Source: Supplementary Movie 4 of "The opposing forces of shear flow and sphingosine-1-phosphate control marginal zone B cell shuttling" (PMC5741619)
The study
The authors place purified splenic marginal zone B cells in flow chambers coated with integrin ligands and film how they behave under shear flow. They compare wild-type cells with cells lacking Arhgef6 (αPIX, a cytoskeleton regulator), the sphingosine-1-phosphate (S1P) receptor S1PR3, or both, with and without S1P.

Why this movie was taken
It is one of eight movies covering four genotypes, untreated or S1P-treated. This one shows Arhgef6-/- S1pr3-/- double-knockout cells without S1P. The matching experiments used ICAM-1 coating (2.5 µg/ml) and a flow of 3 dyn/cm². Single panel, wide-field transmitted light, 10x objective; cells are unstained and appear as small round grey bodies. Coloured dots and lines are overlaid on tracked cells and their paths; they are not fluorescence, and the paper gives no meaning for individual colours. In the paper's track plots upstream appears to be toward the top; the movie's flow direction is not marked, and the same orientation is only presumed. Assays typically ran about 30 min; frame interval and scale are not given.

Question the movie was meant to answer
How do cells lacking both Arhgef6 and S1PR3 move on ICAM-1 under shear flow, in speed, direction and path shape?

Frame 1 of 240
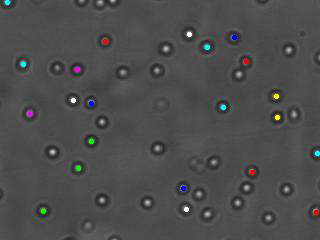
These are marginal zone B cells, which in the spleen sit where blood percolates past the follicles, so they have to hold position and crawl against fluid drag. Their integrin LFA-1 grips ICAM-1, here coated on the chamber floor. Actin polymerisation pushes the front forward while myosin contraction retracts the rear. In other work, lymphocytes crawling on ICAM-1 under shear often turn upstream, so flow can act as a directional cue as well as a load.

The double knockout removes two inputs to this machinery. Arhgef6 (αPIX) is an exchange factor that activates Rac and Cdc42, linking adhesion sites to actin remodelling. S1PR3 is one of the receptors through which these cells sense S1P, a blood-borne lipid. No S1P is added, so the movie probes baseline crawling; any effect of losing S1PR3 would have to come from residual ligand or altered cell state.

At the start, the cells lie scattered over the ICAM-1, mostly singly, with compact round bodies and no polarised shape resolved at 10x, where thin lamellipodia could be missed. A few fainter cells probably lie out of focus and may be less firmly attached. The tracked cells have no paths yet, so a single frame cannot separate firm adhesion from crawling.

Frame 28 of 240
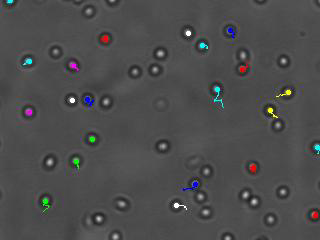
The double-knockout cells are held on ICAM-1 and many of them crawl, though mostly over less than one cell diameter, at most about two, and without a common heading. One cell in the right half of the field zigzags: it advances toward the presumed upstream side, turns sideways, doubles back and then goes upstream again. Others creep sideways, and a few untracked cells drift the opposite way. Several tracked paths lean upstream, but the bias is too weak to separate from random crawling so far.

Some cells barely shift, so attachment does not guarantee locomotion. None of the tracked cells is swept off, which suggests that LFA-1 bonds withstand the load. Paths across or against the presumed flow need active traction, so actin can still drive protrusion without Arhgef6, probably through other Rac/Cdc42 exchange factors. The sharp turns suggest that fronts are short-lived and re-form elsewhere.

Two neighbours touch and exchange positions, then separate, so their contact is transient. Whether any of this is mutant-specific needs the wild-type movie.

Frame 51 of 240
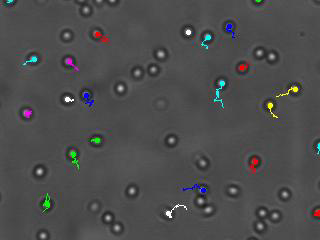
The double-knockout cells mostly stay attached but are poor at keeping a heading. The lowest tracked cell on the left advances toward the presumed upstream side early in the interval, holds there, then backs down along almost the same path. The zigzagging cell also slips back before climbing upstream again. These backward steps are slow and short, so they are not detachments. Either the front collapses and a new one forms at the opposite side, or drag pulls the cell back as adhesions turn over; the tracks cannot separate these.

Grip does fail outright once. An untracked, well-focused cell below a tracked one at right creeps sideways and slightly downstream, then is gone from one frame to the next, probably carried off when its LFA-1 bonds gave way.

The upstream lean is clearer: about three times as many cells gain upstream ground as lose it, though others move sideways or downstream. Sensing of flow through LFA-1 is a plausible cause. Two untracked cells briefly become oval while moving, then round up, so polarity is sometimes visible, but short-lived.

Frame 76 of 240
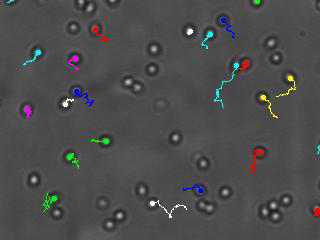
The double-knockout population keeps drifting upstream at about the same modest rate, roughly a quarter of a cell diameter per cell over this interval, while some individuals hold a heading for longer, so persistence looks variable rather than simply absent. The zigzagging cell holds an oblique upstream heading for most of the interval, reaches a nearly stationary neighbour and keeps climbing along its side, so contact does not arrest it. One cell in the right half switches from sideways to upstream crawling, and a lower-middle cell, which had been descending, turns sharply and climbs. Such turns need a new protrusive front; drag on LFA-1 bonds may bias where it forms, but front placement is not visible here.

The bias remains incomplete: one tracked cell on the left moves sideways, another slips slightly downstream, and the lowest tracked one leaves its back-and-forth path on an upstream diagonal. Several untracked neighbours touch, pivot around each other and part again, suggesting weak cell-cell adhesion. An untracked cell is briefly oval again, so resolved polarity remains transient.

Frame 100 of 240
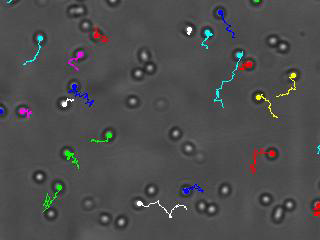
The double-knockout cells can turn into an upstream heading, but they lose it just as readily. Two tracked cells on the left that had been moving sideways or obliquely now climb toward the presumed upstream side, and the long-path cell leaves its stationary neighbour still climbing. In contrast, a tracked cell at right turns from upstream to sideways, the climbing lower-middle cell does the same, and the one beside it reverses almost along its own path. Cross-flow turns and reversals cannot be passive drift with the flow, so fronts are probably being rebuilt at new sites, with shear only biasing where.

Of two touching untracked cells, one moves upstream to join another pair while its partner slips a little over a cell diameter downstream, so the same flow does not impose one direction. Two other pairs press together into single elongated outlines; an oval shape in a crowded spot therefore need not mean polarity, although one traceable single cell does elongate. No tracked cell detaches.

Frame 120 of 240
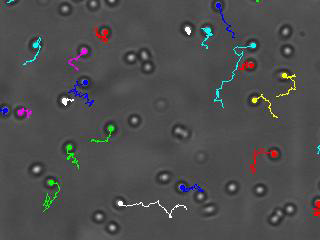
Individual double-knockout cells keep losing upstream headings, yet the population gains upstream ground at least as fast as before. The long-path cell veers sideways, then crosses the presumed flow in the other direction; the left-hand climber stalls and backs down its own path; two more climbers turn sideways. Others still climb, and cells gaining ground outnumber those losing it by more than two to one, so the bias is a property of the population rather than a fixed heading of each cell. Meanwhile the lower-middle cell runs almost straight across the flow for about one and a half cell diameters, so a persistent front is still possible without Arhgef6; it simply need not point upstream.

Grip fails twice more. One untracked cell at lower left creeps slightly downstream, then vanishes abruptly, and a fainter cell above the lower edge also disappears. Both were probably carried off when their LFA-1 bonds failed; the fainter one may already have been loosely held, though other faint cells stay put. Tracked cells may therefore over-represent firm adherers.

One elongated outline at lower right separates into two bodies, confirming a touching pair rather than polarity.

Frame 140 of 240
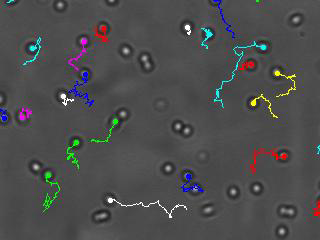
The double-knockout population keeps its steady upstream drift, but with a different set of cells carrying it. The two left-hand tracked cells near the stalled climber advance upstream, and the lower-middle cell that had reversed now turns and climbs, its untracked neighbour moving up behind it. Such reorientation without a change in heading elsewhere suggests that each cell places its own front, with shear on LFA-1 bonds only weighting the choice. The long-path cell, for instance, continues across the presumed flow, and the persistent cross-flow runner has now held its heading for roughly three cell diameters.

Downstream displacement takes two forms. A cell leaving the lower-right cluster creeps downstream steadily while staying attached, through active crawling or slow slippage. By contrast, the lower member of an untracked pair at upper right lurches about a third of a diameter downstream and is gone in the next frame, probably by detaching, while its former partner climbs. The direction of that lurch fits the presumed flow, and the cell was sharply focused and apparently well settled.

Contacts remain exchangeable: a three-cell group loses one member while other cells newly pair up.

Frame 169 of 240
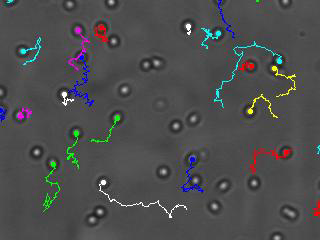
The double-knockout population moves further upstream, and the clearest convert is the persistent cross-flow runner: it finally bends toward the presumed upstream side and climbs over a cell diameter. Crossing the flow was therefore not a fixed state; shear on LFA-1 bonds may have biased its next front. The left-hand climbers, the lower-middle climber and several untracked cells also advance, one untracked cell by well over a diameter after leaving its tracked neighbour.

Response to the same flow remains individual. The long-path cell arcs from sideways to downstream over successive frames, ending beside a tracked cell that edges up to meet it. Another tracked cell creeps downstream, as does the cell that left the lower-right cluster. The smooth arc suggests steered crawling, although slow adhesive slippage could add to it.

The lower-middle climber's neighbour now stays behind, so their earlier joint ascent was probably not coupled. Pairs again pivot or part, and no detachment is evident.

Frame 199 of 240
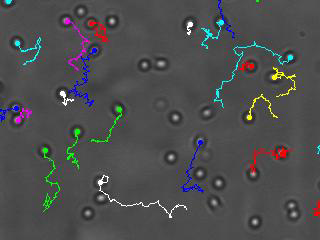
Adhesion fails in several double-knockout cells after a quiet interval, even as many attached ones still crawl upstream. Three untracked cells on the left side disappear abruptly at different times, probably as their LFA-1 bonds give way. Two had been climbing until shortly before, so active locomotion does not guarantee grip; one of them is thrown nearly a diameter downstream in a single frame just before it vanishes. The third goes a few frames after a tracked cell crawls into contact; the collision may have loosened it, but one case cannot show that. Near the upper edge, another untracked cell lurches most of a diameter downstream in the last frame, too fast for crawling here and more like partial release. Both lurches run the same way, which supports the presumed flow direction.

The former cross-flow runner turns a small closed loop and ends almost where it began, so its upstream conversion was brief and path length exceeds net progress. The long-path cell leaves its neighbour sideways and then obliquely upstream, which favours steering over drag in its earlier descent. The lower-middle climber advances over a diameter nearly straight. Thus persistence still varies between cells, and losses among untracked ones strengthen the concern that tracks favour firm adherers.

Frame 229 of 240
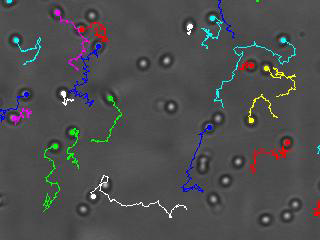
The double-knockout cells still gain upstream ground, but each settles its own heading. The clearest case is the former cross-flow runner: it moves over a cell diameter sideways and downstream while its untracked neighbour climbs past it by about as much. Neighbours that close feel nearly the same flow, so drag alone cannot set direction; independently placed fronts probably do, although slippage could add to the runner's descent.

The long-path cell makes a smooth turn and climbs over a diameter, while the lower-middle climber keeps its upstream diagonal until it touches another cell. Two left-hand climbers turn sideways. An untracked cell starts slowly, then crosses the flow by more than two diameters to join another, so sustained cross-flow runs are not unique to one cell.

LFA-1-dependent grip fails once more: the well-focused untracked cell near the upper edge that had just lurched downstream is gone in the very next frame, so partial release ended in detachment. The faint bodies in the middle stay in place, now close beside crawling neighbours, so being out of focus does not by itself mean weak attachment. No tracked cell visibly detaches.

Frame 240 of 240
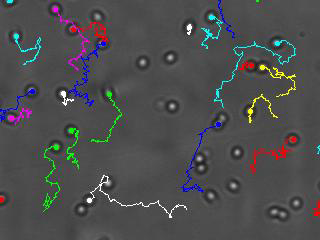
The double-knockout cells end as they have behaved throughout: attached, motile and very unequal in how long they hold a direction. A tracked cell at right that had been descending reverses and climbs more than half a diameter along its own path. If the presumed flow is correct, this return needs active traction, probably from a new front opposite the old one. The long-path cell instead turns sideways, and the former cross-flow runner keeps slipping or crawling downstream. The lower-middle climber veers sideways along its neighbour, so contact may redirect it without arresting it.

An untracked single cell elongates along the flow axis as it climbs, then rounds up, linking brief polarity to a run. Pairs still form and part, and no cell visibly detaches.

Over the whole movie most paths gain upstream ground, yet some cells turn within a diameter while a few hold one heading for three or more. Attributing that spread to loss of Arhgef6 or S1PR3 requires the other genotypes.

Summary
Marginal zone B cells grip ICAM-1 through LFA-1, push a front forward with actin and retract the rear with myosin, so they can crawl while fluid drags on them. At frame 1 the double-knockout cells are attached, round and mostly single. By frame 28 many have crawled, mostly less than a diameter, with no common heading. From then on the population drifts toward the presumed upstream side at a roughly steady rate to the end, although individuals keep turning, as between frames 76 and 120. By frame 199 one cell has crossed the flow and closed a small loop. Eight untracked cells vanish abruptly between frames 44 and 200, probably by detaching. Four of them shift downstream in their last frame, two by nearly a diameter, which supports the presumed flow direction. At frame 240 most tracked cells lie upstream of their starts, five by more than four diameters, yet a few have barely moved. Attachment, locomotion and steering thus vary separately between cells. The frame interval is not given; assays typically ran about 30 minutes.

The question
Direction is clearest: most cells gain upstream ground, so losing both proteins does not abolish this bias. A review reports upstream crawling by marginal zone B cells on ICAM-1 and says it is lost when S1P signalling is ablated (PMC10651737); loss of S1PR3 is not enough for that here. Net displacement of tracked cells spans half a diameter to about seven. Against the wild-type movie, and assuming the same frame interval, these cells are more motile: median path about 5.8 diameters versus 3.1, and upstream gain 1.8 versus 0.2. Much of the gap is the share of near-stationary cells, about 4% versus 40%, but moving cells also travel farther. Among movers, net progress per path is similar (0.43 versus 0.45), so they are faster rather than clearly straighter. The authors' caption likewise says faster than wild type, with longer tracks. The Arhgef6 movie lies between the two in path and stationary share, and the S1PR3 movie is not faster than wild type, hinting that Arhgef6 loss drives the speed. There is one movie per genotype, and only cells that stayed in view were compared, which favours firm adherers.

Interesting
1. One cell travels about seven diameters across the flow over the whole movie, nearly five of them after frame 76, with little net upstream gain, while neighbours climb. Front placement may be partly independent of shear. The path is certain, the cause a guess. Reversing or stopping flow while imaging an actin reporter would test it.

2. Some cells stay attached yet barely move, such as the one the long-path cell passes (frames 76-120), and such cells are far commoner in the wild-type movie. Losing Arhgef6 may ease release of the rear or help cells start polarising. I am confident of the behaviour, not the reason. Varying ICAM-1 density, or imaging high-affinity LFA-1 and contact area in each genotype, would separate these.

3. Cells touch, slide past and part, and one cell vanished a few frames after a collision (by frame 199). Contact might redirect cells or weaken adhesion. Redirection is plausible; loosening rests on one case. Comparing turning and detachment rates after contacts with isolated cells, at several densities and in wild type, would test both.

